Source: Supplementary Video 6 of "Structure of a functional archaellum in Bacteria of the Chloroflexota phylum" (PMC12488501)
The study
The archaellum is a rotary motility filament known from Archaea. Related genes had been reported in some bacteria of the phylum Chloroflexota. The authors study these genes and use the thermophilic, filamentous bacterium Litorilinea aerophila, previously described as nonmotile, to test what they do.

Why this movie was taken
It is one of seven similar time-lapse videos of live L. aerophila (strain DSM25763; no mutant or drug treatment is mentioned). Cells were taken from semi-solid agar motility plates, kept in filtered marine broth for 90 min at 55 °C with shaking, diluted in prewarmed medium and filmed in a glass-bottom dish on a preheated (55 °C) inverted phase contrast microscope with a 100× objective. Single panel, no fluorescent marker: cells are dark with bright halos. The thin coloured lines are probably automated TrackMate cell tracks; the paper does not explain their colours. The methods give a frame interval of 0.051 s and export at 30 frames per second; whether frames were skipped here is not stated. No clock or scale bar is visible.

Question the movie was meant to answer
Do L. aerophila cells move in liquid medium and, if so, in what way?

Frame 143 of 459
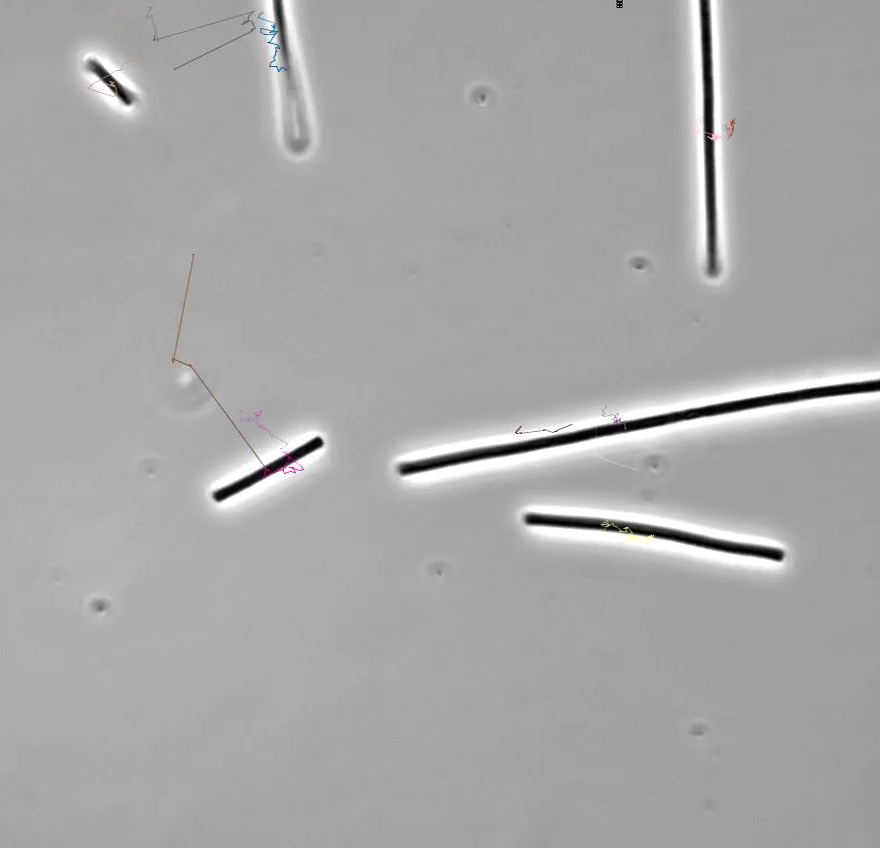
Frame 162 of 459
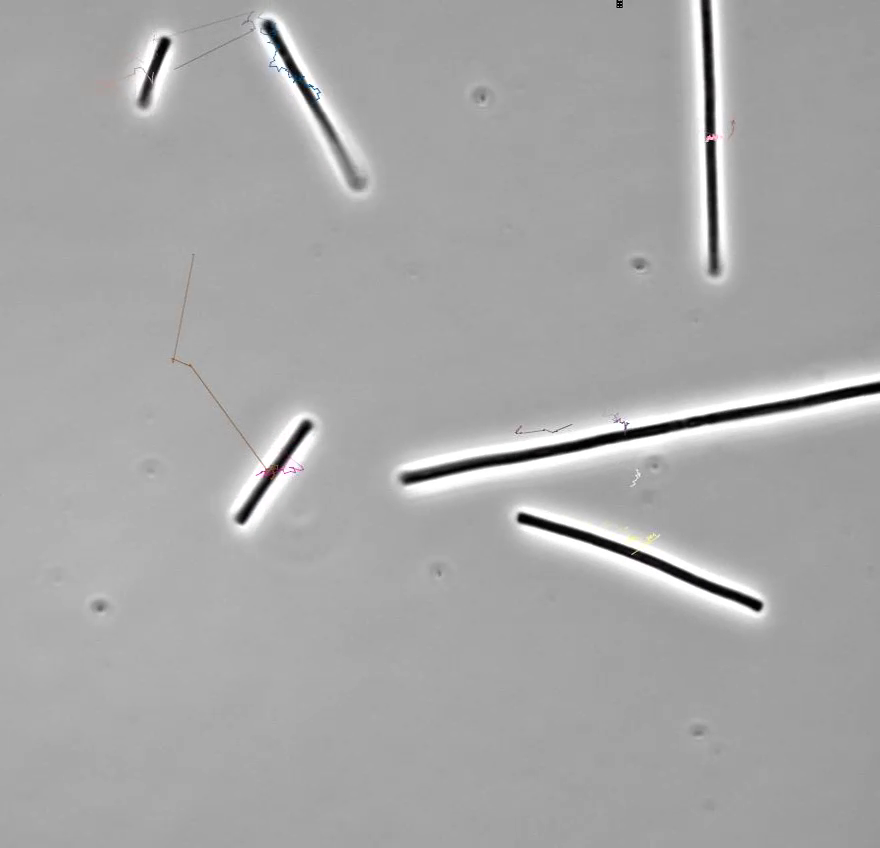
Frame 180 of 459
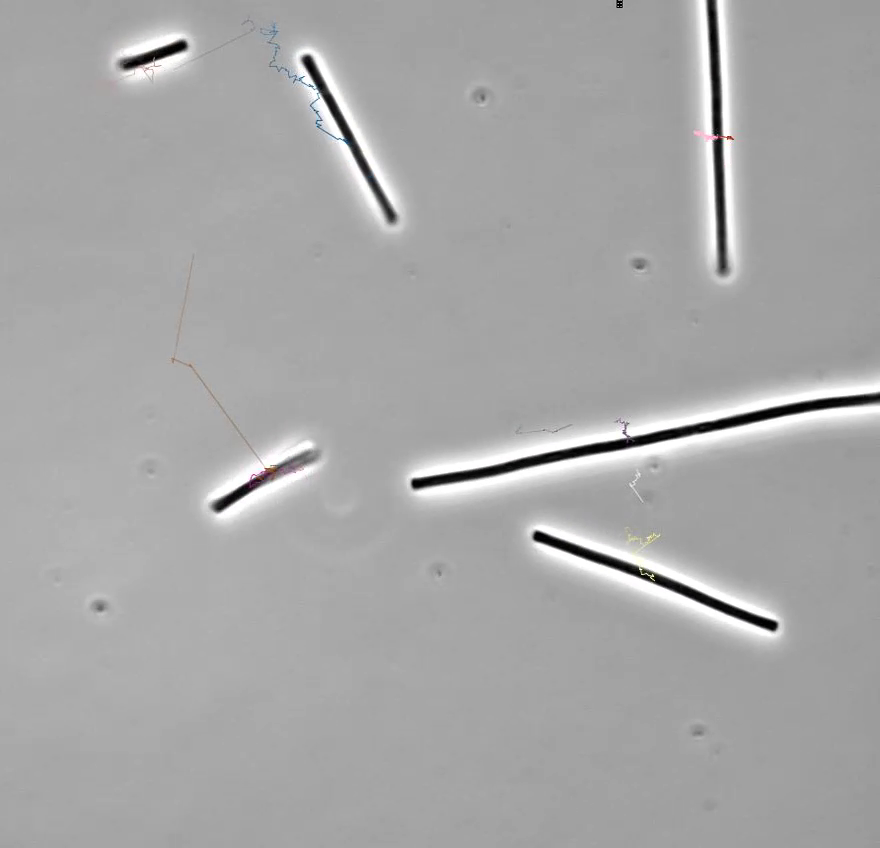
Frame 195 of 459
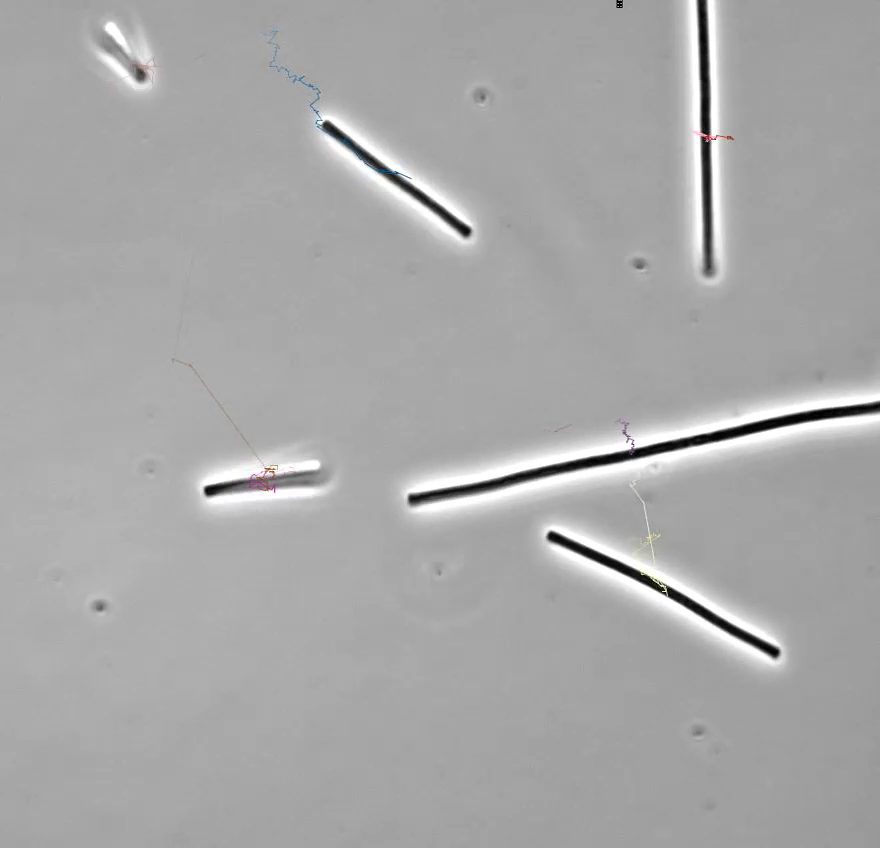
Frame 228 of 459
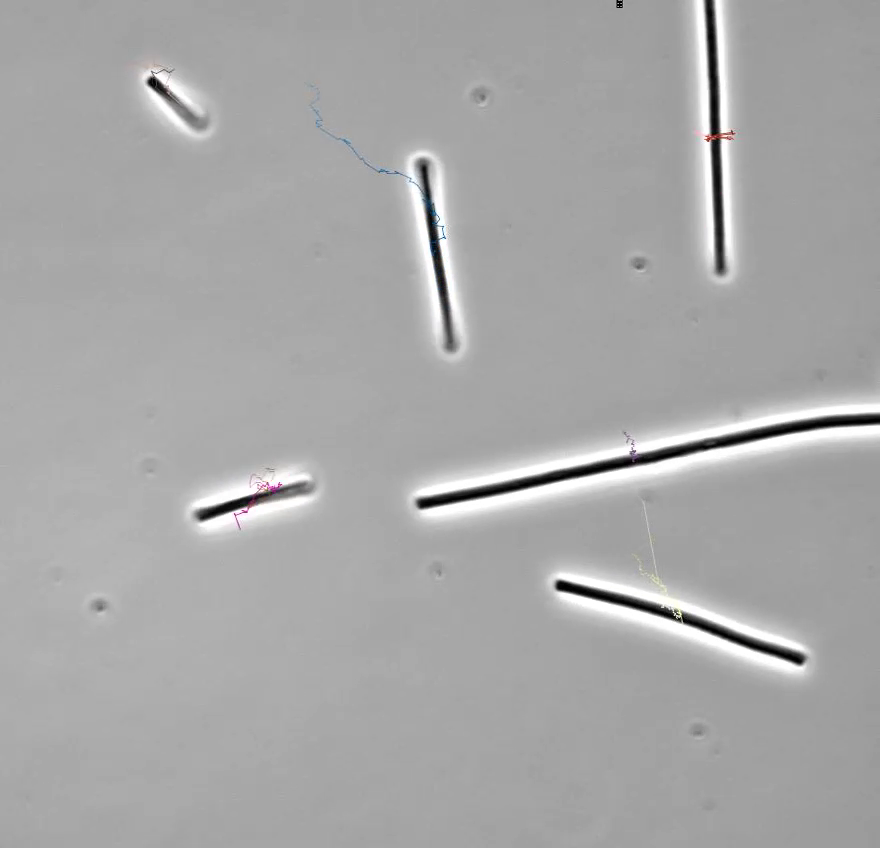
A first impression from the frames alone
One filament makes a long end-first run with the same pole leading, then halts. Seen: the rod enters end-first and advances along its axis while the axis swings by tens of degrees. It crosses the longest filament, clears it, and makes almost no further axial progress. Known: a free Brownian rod does wander more along its axis than across it, but it has no lasting preference for one end. Inference: a course that follows the body axis through turns, past a slower neighbour, is the best sign of polar thrust here. The fixed leading end suggests one dominant motor pole that did not reverse during the run. One filament in one film cannot exclude a favourable local current.

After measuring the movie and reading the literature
A drifting bacterial filament swims end-first, then pauses
One bacterial filament about 18 micrometres long advanced with the same end in front for about 200 video frames, farther than its drifting neighbours and along its own turning axis, then stalled and moved on slowly without swapping ends.

What could not be tested comes first. There are no tracer beads at the filament's depth, no nonmotile control and no visible archaella. The case concerns one filament, one run and one pause.

The observation holds. I fitted a rod to the filament and checked overlays. From frame 165, when it is fully in view, to 369 it advanced 585 pixels along its own axis, roughly 55 micrometres by a scale inferred from cell width, while turning by about 80 degrees. Every 16-frame window was forward. It then lost 30 pixels over frames 369-405 and crept on with the same end in front. 'Halts' is better called a pause followed by slower motion.

The interpretation is partly supported. Free neighbours drifted right and down and account for a share of the run. After subtracting them, the excess is strongly axial (6.9 standard deviations) and about zero sideways, although short windows show sideways excess up to about one pixel per frame. A simulated passive rod with the same drift fell 4 to 5.5 standard deviations short. A model without drift fits the whole track worst, so both components are needed. Axial self-propulsion is likely; a local current is not excluded. 'One dominant motor pole' is untested, since a polar motor may push or pull.

Counts limit how far this generalises. After drift removal, 6 of 15 testable tracks show axial motion beyond three standard deviations: five in Video 1 and this one; Video 7 gives none of two. Motion that follows the axis beyond any constant drift is significant in 2 of 18 tracks, most of which turned little. Tracks of 18-22 micrometres pass in 4 of 4, those above 24 in 0 of 4, those below 16 in 2 of 7. In Video 3 a filament about 50 micrometres long ran, paused and ran again, without a drift test.

The paper already reports directional swimming, switching and polar appendages (Fig. 4); its supplementary text and captions hold no swimming tracks. The finding is mostly the paper's conclusion seen in one cell. The pause without reversal is a small addition.

One caution: cells here with no net axial motion still give 10-13 micrometres per second frame to frame at the stated 0.051 seconds, near the published mean of 10.46. Their jitter would suit passive rods if frames were about 0.4 seconds apart, but other tracks give scattered values. Skipped frames or active shaking are both possible, so absolute speeds need the true interval.

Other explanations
1. Brownian axial wandering plus common drift (about 10%). For: neighbours drift the same way; three of four free rods here show jitter of the size and anisotropy expected of passive rods if frames are about 0.4 s apart. Against: observed advance is 4-5.5 sd beyond simulation, and 0.1-1.6% of simulations had all 16-frame windows forward.

2. Local current beside this filament (about 8%). For: no tracers at its depth; dish heated to 55 C; drift clearly present. Against: excess stayed mainly axial while the axis turned by about 80 deg; perpendicular excess about zero overall. Not excluded.

3. Sideways glide of a tilted sinking rod (about 2%). For: ends leave focus. Against: leading end blurred at 301, trailing end at 341, direction unchanged.

4. Stall from collision. It had cleared the long neighbour by 364, before the stall. Contact with glass, or a motor state change, cannot be told apart. Part of the slowing is geometry: neighbour drift along the axis went from +1.25 px/frame (285-325) to -0.53 (365-405); even so the axial excess fell to -0.23, then returned to +1.60.

5. Tracking or display artefact: rejected by overlays, stable specks and no identical consecutive frames.

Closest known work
Nearest: PMC12488501 (source, opened): same movies; directional swimming, switching, polar archaella. Left as new: this single track, its fixed leading pole, the pause and the drift subtraction.

PMC13319060 (opened by keyword): follow-up on the L. aerophila envelope; polar archaellum; no swimming analysis in the passages seen.

PMC7478972 (opened by keyword): haloarchaea tracked in 3D; run-and-reverse at about 2 um/s, mean runs 12-15 s, set against Brownian motion. Same: slow persistent archaellum-driven runs. Differs: short archaeal cells, hundreds of runs, reversals, bulk liquid.

Search abstracts only, not opened: PMC5711944 and PMC8478464 (polar flagella can push or pull, so a fixed front does not identify the motor pole); PMC13747009 (chemosensory and archaellum genes).

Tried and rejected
My earlier claim that about 50 um filaments also self-propel was dropped: the Video 1 case had axis-locked 0.0 and z 2.9, and Video 3 was not drift-tested. My earlier '4 of 5 movies' count was dropped because it ignored drift: 11 of 18 free tracks beat a no-drift jitter null, but only 6 of 15 pass after neighbour subtraction.

Plain thresholding broke the rod at track lines and crossings; replaced by the capsule fit. Drift-versus-thrust fit after frame 367 was uninformative (1.54 +/- 3.99). Lag-1 axial autocorrelation (-0.02 to 0.06) does not settle frame skipping. Frame-interval estimate from jitter: 0.38-0.49 s for target run, left and small cells; but 0.21 s (rotation, target after stall), 0.14-0.27 s (25 um filament) and 0.09-0.93 s in other movies: a warning, not a calibration.

